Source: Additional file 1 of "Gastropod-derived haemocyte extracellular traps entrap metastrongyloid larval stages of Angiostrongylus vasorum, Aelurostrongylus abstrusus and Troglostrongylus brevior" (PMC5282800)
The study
The authors isolate haemocytes (circulating immune cells) from two slugs (Arion lusitanicus, Limax maximus) and the giant African snail (Achatina fulica), put them with live larvae of three lungworms of dogs and cats (Angiostrongylus vasorum, Aelurostrongylus abstrusus, Troglostrongylus brevior), and study how the cells respond.

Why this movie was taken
To watch live larvae and haemocytes together in vitro. It is greyscale light microscopy, apparently phase contrast, with no fluorescent marker. The long worm-shaped bodies are larvae; the small round cells are haemocytes. It appears to be several clips joined together, with text banners naming the pairing; one near the end reads "A. fulica haemocytes confronted with A. abstrusus L1" (L1 = first-stage larva; L3 = third-stage). The pairing in the opening clip is not known from the frames available. Magnification may differ between clips. The scale bar reads only "100 Pixel"; frame interval and time after mixing are not given.

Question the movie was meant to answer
How do haemocytes and live larvae behave when placed together, and does this depend on the parasite species or larval stage?

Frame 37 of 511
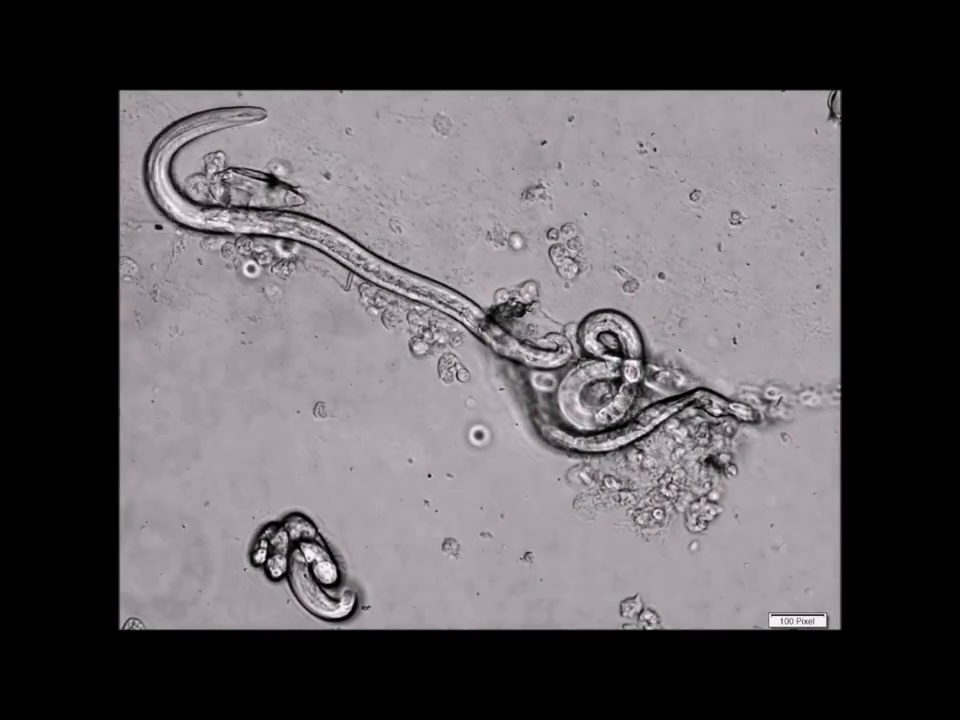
Gastropod haemocytes are the mobile immune cells of the snail or slug's open circulation, and here they face lungworm larvae far too large for any one cell to engulf. In nature, L1 enter the gastropod by being eaten or by burrowing through the skin (PMC7077054), then develop to infective L3 inside it. In other molluscs, haemocytes recognise foreign surfaces through lectin-like receptors, adhere, recruit neighbours and wall the invader off, attacking it with reactive oxygen species; some also cast out extracellular DNA traps. The experiment asks whether such a response can hold a live nematode, which is powered by longitudinal muscles working against a pressurised body and protected by a tough cuticle.

One larva is plainly alive: as the clip opens, the free end of the extended larva recurves on one side of the nearest haemocyte cluster, then flips across to arch over its other side. Contact is already made, unevenly. Haemocytes lie in clumps along the middle of this larva, on it or merely beside it, but leave the curved end bare, and a large aggregate lies against the tangled, looped worm material next to it. Beyond the tapered end there, cells lie in a row, perhaps held by sticky extracellular material, though without a DNA stain this could equally be mucus or cell debris. A separate, tightly coiled larva has few cells on it, and many haemocytes remain single.

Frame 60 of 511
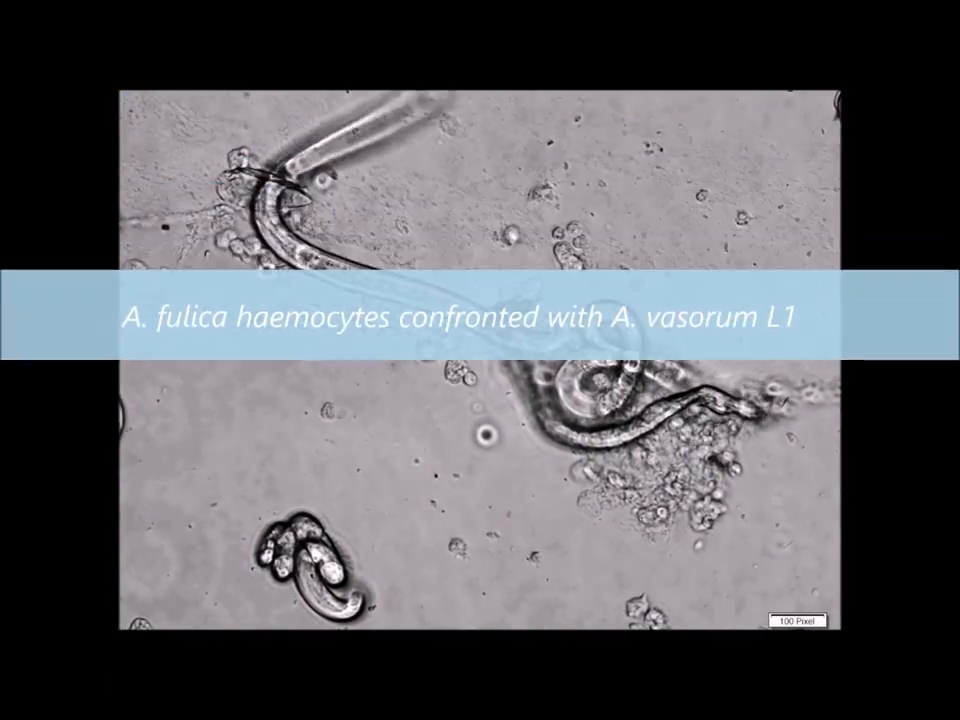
The free part of the extended larva is strong, and the haemocytes beside it have not immobilised it. Its body-wall muscles first draw the bend inward and curl the free end over, then throw that end outward and out of the focal plane, the quicker phase. Its opposite end moves too: it rolls from a loose fold into a tight hook beside the tangle, and the nearest loop of the tangle is drawn toward it by about a quarter of a body width while the separate coil stays put. The two are probably joined, by sticky material or simple entanglement, so the stroke is passed on.

The larva slides past haemocytes that keep their places, and one cluster once inside its bend ends up outside it. Many of the cells lining its middle are therefore probably fixed to the glass or to each other, not to the worm. As the body withdraws, it uncovers branching strands between this cluster and the substrate. They could be extracellular traps, but mucus remains possible. The banner names the pairing as *A. fulica* haemocytes with *A. vasorum* L1.

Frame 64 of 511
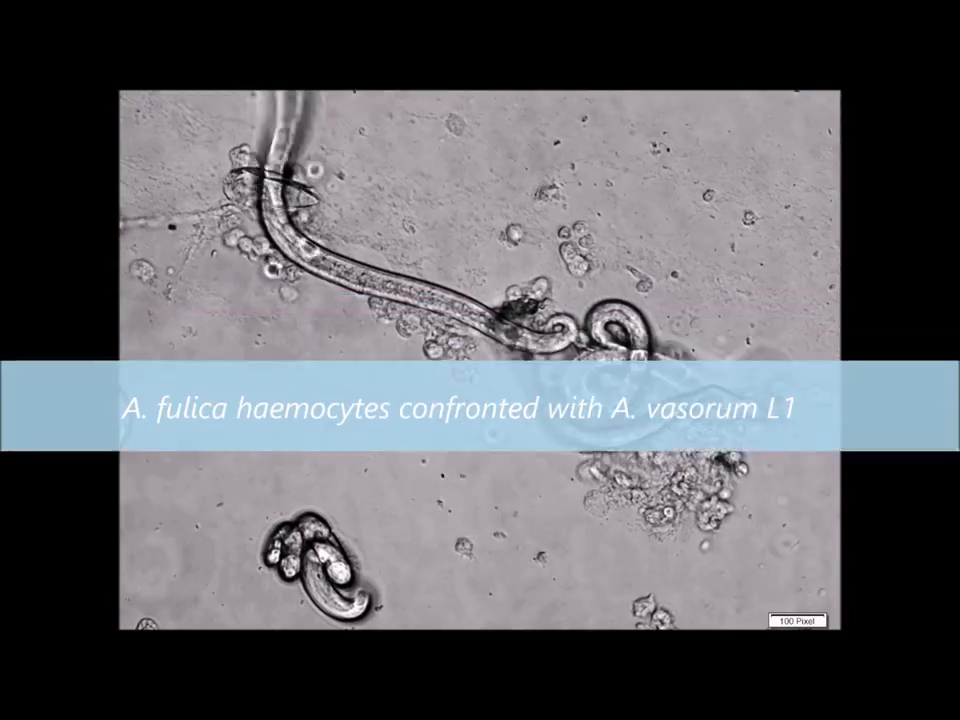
The larva's body wall keeps driving the free end: the bend opens as that end swings away from the tangle, until the front portion is nearly in line with the body just behind it and still out of the focal plane. In nematodes, this takes longitudinal muscle shortening on one side while the other relaxes, so nerve and muscle here still work.

The body beside the upper haemocyte cluster barely shifts, acting as a pivot. The cluster and the pointed, fibre-like structure crossing there may brake the larva, but friction with the glass or the larva's own posture could do the same. Neither stops the swing, and the cells show no visible spreading or recruitment.

The larva's far end stays curled in its tight hook, against a dark clump of cells or debris, and the adjacent loop keeps the displaced position it was drawn to. One end is thus active while the other holds a bend, consistent with local tethering but not proof of it.

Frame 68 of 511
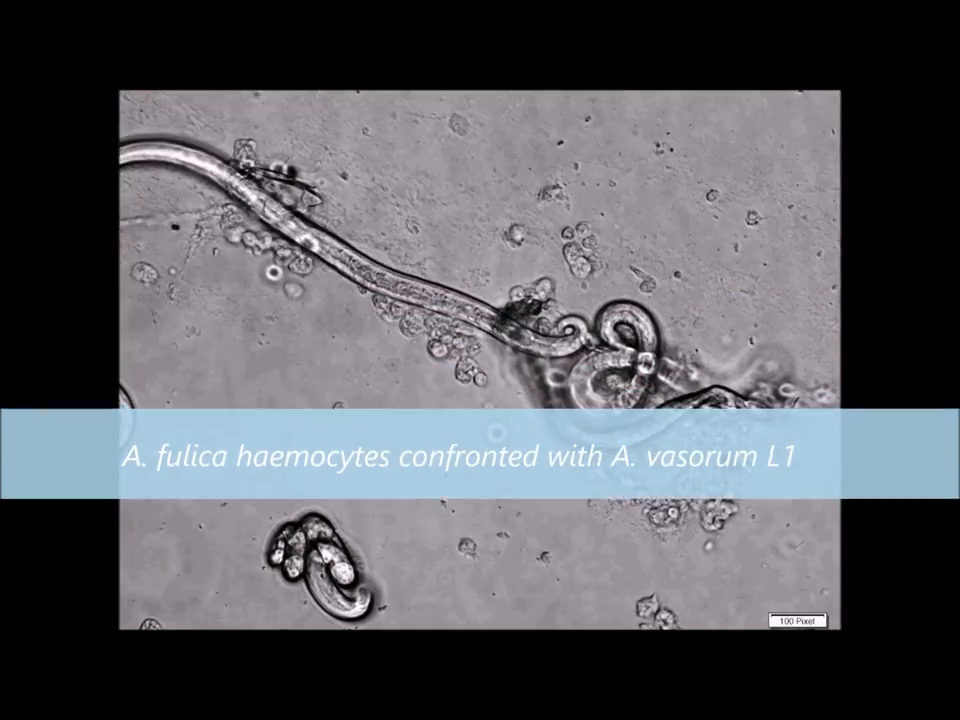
The *A. vasorum* larva reverses its bend and drives the free end right across the upper haemocyte cluster, most quickly midway through the interval. In a nematode, this means the muscles on the opposite side are now shortening. The free part, which had pointed away from the glass plane, comes down nearer to focus, arched over the far side of the cells.

The haemocytes do not hold this stretch of body. As the worm crosses, it leaves one cell or small group on its far side and others where they were, and a bright round cell that touched the inside of the bend is left free. The fibre-like structure also stays put. This weakens my earlier suggestion of a brake there: the body slides past, so these cells are probably stuck to the glass or to one another more firmly than to the cuticle.

The hooked end keeps its shape beside the dark clump and shifts little, so anchorage there remains possible, but a resting tail would look the same.

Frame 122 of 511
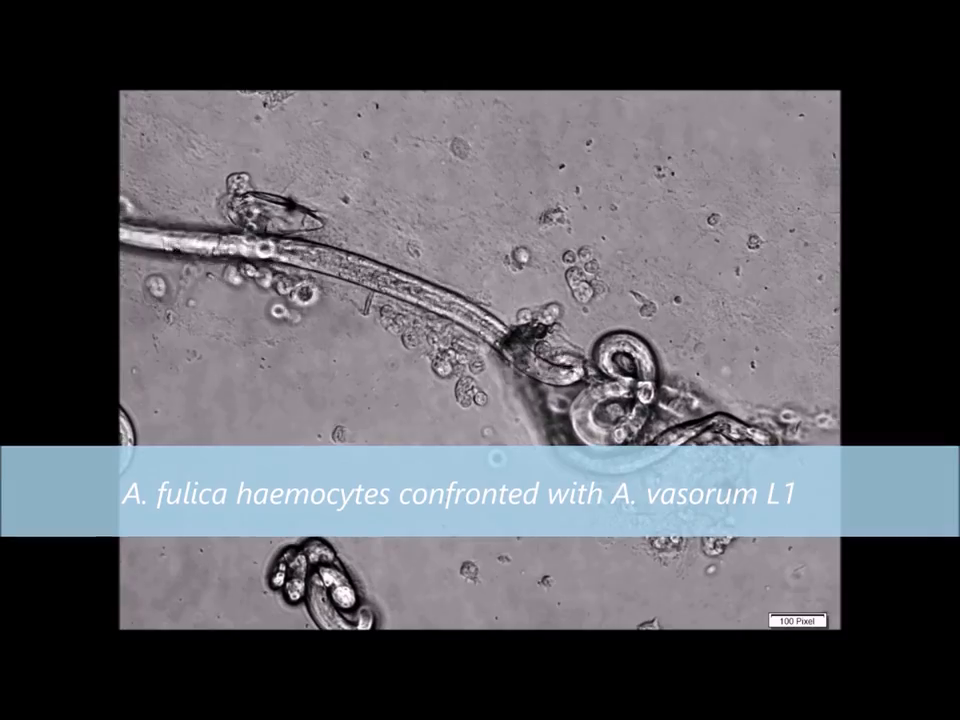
The *A. vasorum* larva runs through almost a full cycle of alternating bends, showing that its neuromuscular drive is intact despite the haemocytes around it. The free end folds back beside the cells, then its tip swings outward, recurves the opposite way, blurs out of focus and finally reaches straight away from the tangle. It advances nowhere, so this looks like thrashing about a pivot rather than crawling.

The haemocytes behave in two ways. The clusters, the cell row and the fibre-like structure stay near their places as the body sweeps over and uncovers them. Looser material is pushed about: a bright round cell beside the free end shifts in and out with the stroke, and the fine strands that ran toward the upper cluster are deflected to the other side of a fixed speck, where they end at a granular haemocyte. The strands therefore bend with the larva and do not stop it. I see no progressive recruitment or wrapping.

The body remains near the dark clump while the hook beyond it loosens and lies lower, and the adjoining loop of the tangle returns most of the way to its earlier place. That suggests an elastic link. A blurred, worm-like band beyond the tangle flattens against the cell row, probably part of another live larva.

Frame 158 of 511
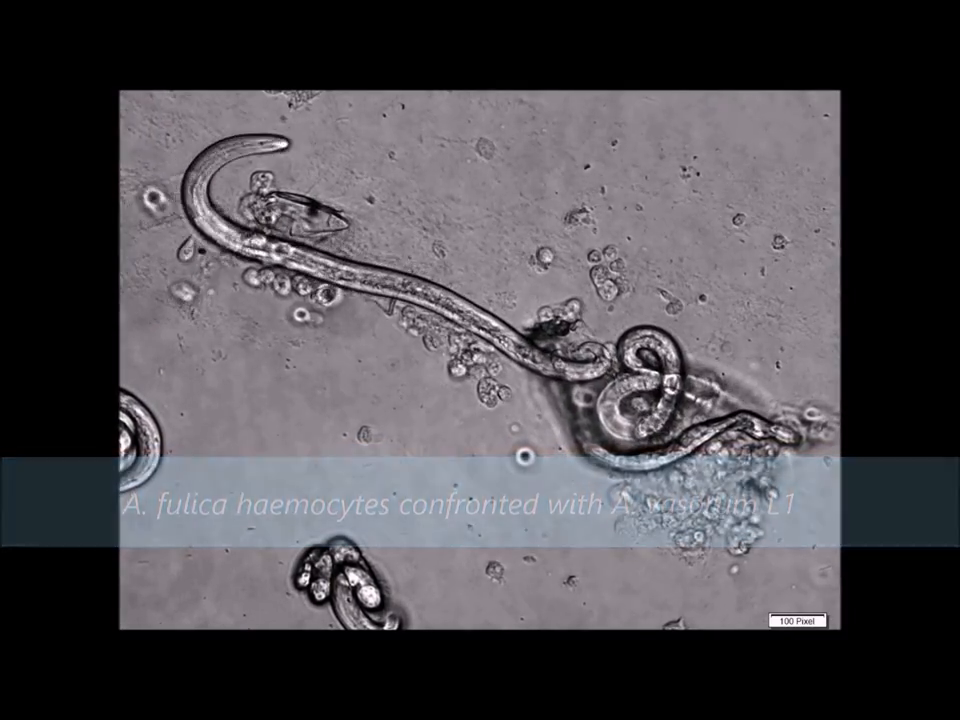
The *A. vasorum* L1 still thrashes strongly, and contact with haemocytes has not visibly weakened it. Its free end first dips away from the upper cluster, then muscle shortening on the opposite side presumably curls it back. The tip sweeps round steadily and ends arched over these cells, in focus.

Once the whole-field drift is discounted, the upper cluster, the fibre-like structure and the cell row beneath the body stay in place. The passing body uncovers a teardrop-shaped haemocyte with its point toward the larva, at a spot that was empty when last exposed. The body or the nearby strands probably shifted it there, and the point suggests a stretched attachment, though settled or migrating cells also taper. No cells visibly crawl in.

At the dark clump, the body now lies beside material it previously overlapped, and the hook has reshaped, so any tether there is loose. As the free end arches over the upper cluster, the nearest loop of the tangle is again drawn toward the larva by about a quarter of a body width, which supports a mechanical link between them. The large aggregate, clearer as the banner fades, borders the curved worm band below the tangle. Two coiled larvae hold their posture; the one drift brings into view carries no obvious cells, so coiling need not mean haemocyte restraint.

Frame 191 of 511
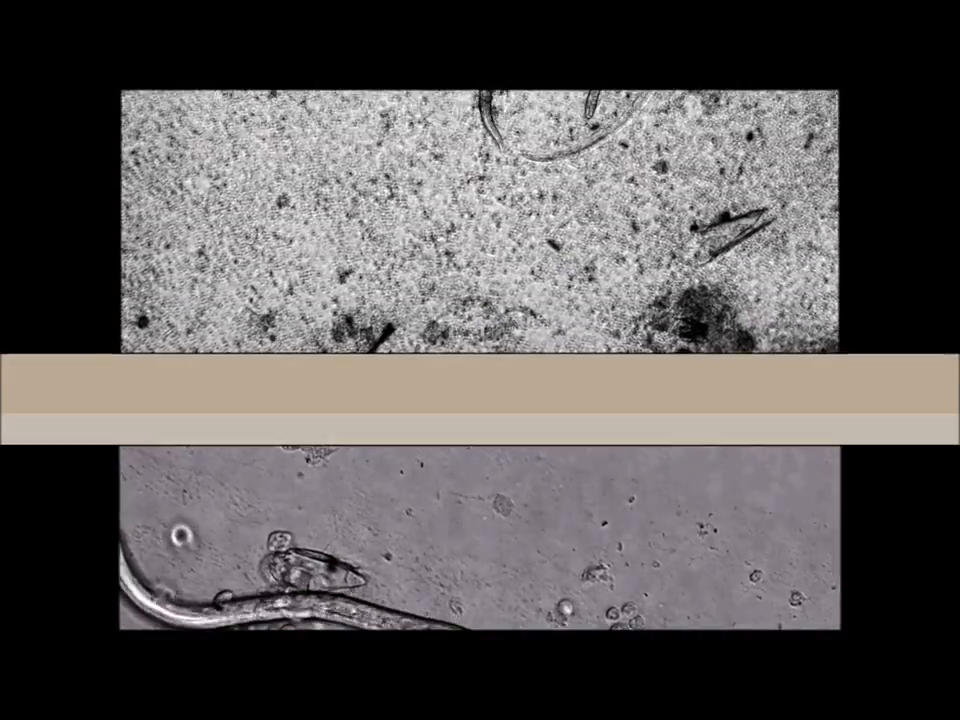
The *A. vasorum* L1 completes another vigorous bending cycle before this clip gives way to another, so the haemocytes never visibly arrest it. Its free end first curls tightly over the upper cluster, then swings quickly to the opposite side, presumably as the opposing longitudinal muscles shorten. It next uncurls, reaches outward toward the coiled neighbour and leaves the view, with the visible body again beneath the cluster.

The stroke sorts the haemocytes by how firmly they are attached. The upper cluster and most of the cell row keep their places, but loose, round cells beside the row are swept outward, one by about three body widths. The teardrop-shaped cell is stretched toward the withdrawing body, then lies about a body width away on the other side of a fixed speck, rounded up. The strands beyond the bend swing with the stroke without visibly restraining the larva, whether they are DNA traps or mucus. The far end unrolls its hook and bends the opposite way beneath the dark clump, so any tether there permits considerable movement.

The incoming clip shows slender worm-like bodies and dark clumps on a densely speckled background. Its pairing is not yet named, and I cannot tell whether the specks are haemocytes, so no response can be compared.

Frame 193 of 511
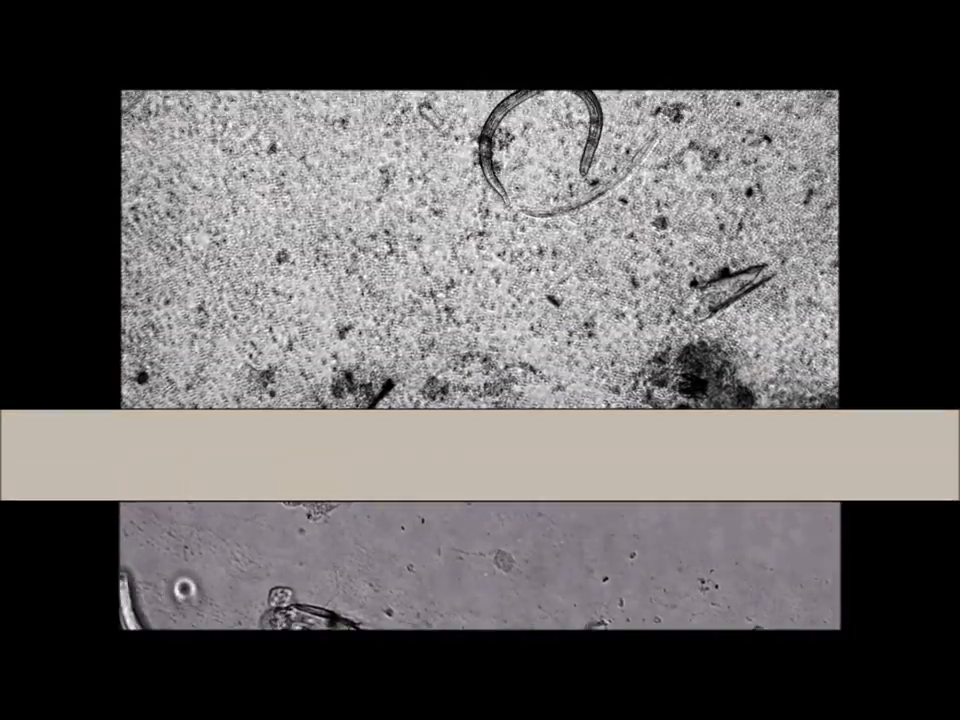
The newly revealed larva holds a deep, open arch that is already closing slightly: the gap between its tips narrows by about a tenth while nearby specks and the pale strand hold their relative positions. So small a change over so brief a stretch could be muscle or passive settling, and no haemocyte response can be followed yet.

I earlier listed slender bodies here. Two of them now look like the opposite ends of this one larva, whose dense contents contrast with a thin, pale strand curving away near one tip. The strand could be an emptied cuticle, since lungworm larvae moult on the way to L3 inside the gastropod, but an out-of-focus or dead larva is also possible.

A small dark clump touches the inner flank of the arch, while most of the visible body is bare. It may be adherent haemocytes or merely debris, so it is not yet evidence of encapsulation. The pairing and larval stage remain unnamed.

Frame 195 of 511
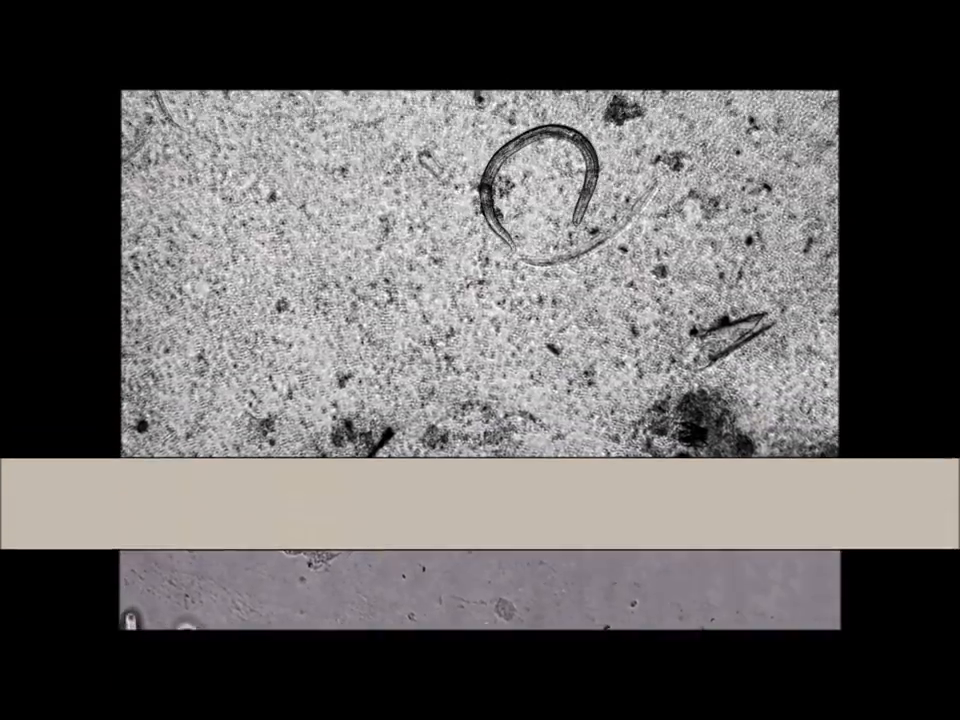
The larva in the new clip is probably alive: its arch keeps tightening, both tips drawing inward until the gap between them is about a fifth narrower, while nearby specks and the pale strand hold their relative positions. The movement comes late in the interval and is clearest at the free end, which pulls away from a neighbouring speck. Muscle shortening along the inside of the bend would do this, although so small a shift could still be passive.

With the whole body now visible, the larva is largely free of attached material. The clump on its inner flank neither grows nor visibly blocks the bend, so I see no encapsulation. The pale strand lies close to one tip but does not follow it, which fits a shed cuticle or a dead larva, without distinguishing them. The pairing is still unnamed.

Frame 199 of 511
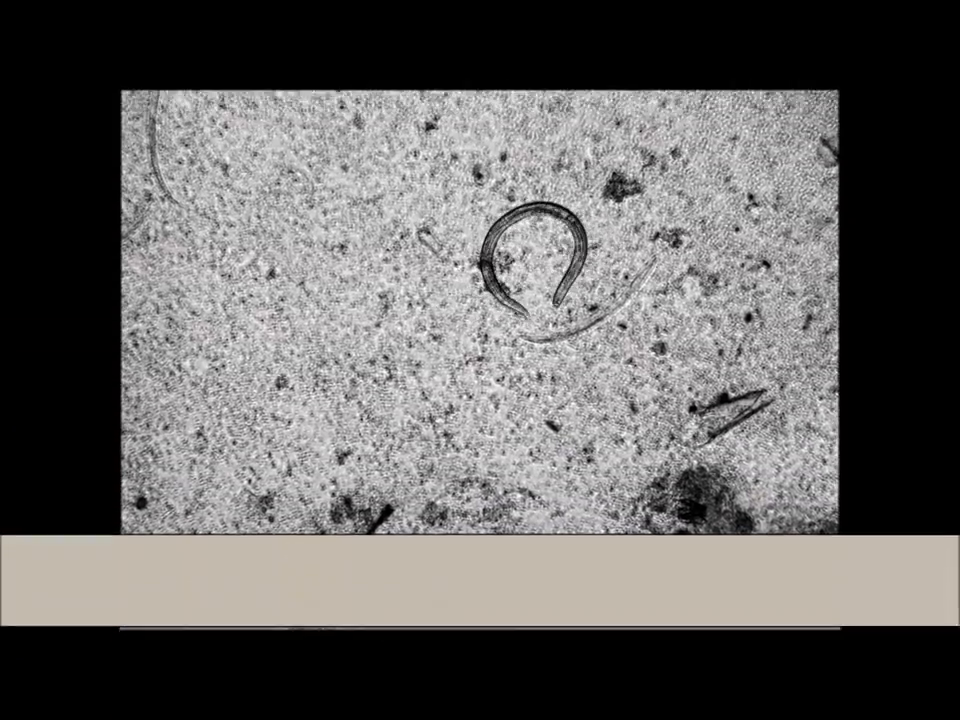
The larva is alive and actively curling: both ends keep bending inward, and the gap between its tips shrinks to about half. Nearby specks hold their relative positions, so this is neither drift nor flow, and I withdraw my earlier caution that the movement might be passive. In nematodes, such a bend comes from longitudinal muscles shortening along the inner side while the opposite side lengthens. Both ends advance together, in small steps that may only reflect how the frames were sampled.

The flank beside the small clump hardly shifts. That clump could be a weak anchor, but the middle of a symmetric curl would also stay put. It gains no visible cells, and most of the body remains bare, so nothing yet suggests encapsulation.

The nearer tip draws away from the pale strand without pulling it, so the two are not firmly joined. That strand, another newly exposed near the edge, and the folded angular object stay still, consistent with empty cuticles, dead larvae or debris. The pairing remains unnamed.

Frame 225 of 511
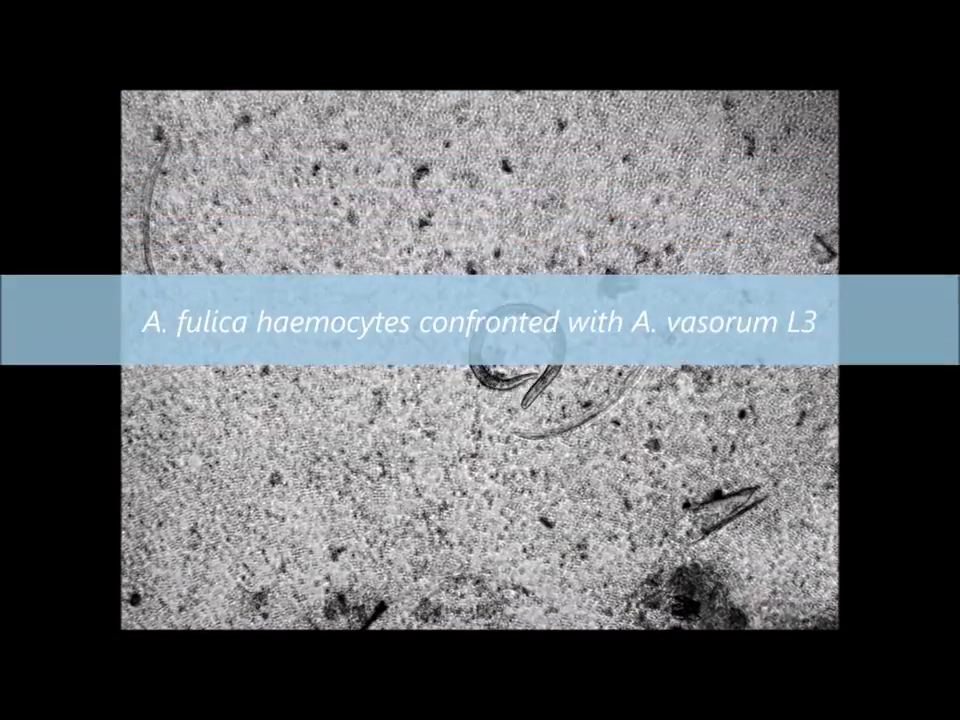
The larva, now named as *A. vasorum* L3 with *A. fulica* haemocytes, completes its curl into a closed loop. Longitudinal muscles on the inner side of the bend presumably keep shortening. The tips close the remaining gap, meet and pause, then cross late in the interval: one end tucks inside the loop while the other slides past it, exposing its tip beyond the crossing. Both ends are thus free of any effective tether, although the middle is partly hidden by the banner at the finish.

While still visible, the clump on the inner flank gains no obvious material, so I see no progressive haemocyte attachment. This L3 bends more smoothly than the thrashing L1, but one larva per stage and unknown frame intervals cannot establish a stage difference.

The L3 label makes shed cuticles more plausible for the motionless pale strands, since reaching this stage requires two moults, but dead larvae remain possible. Which background specks are haemocytes is still unclear.

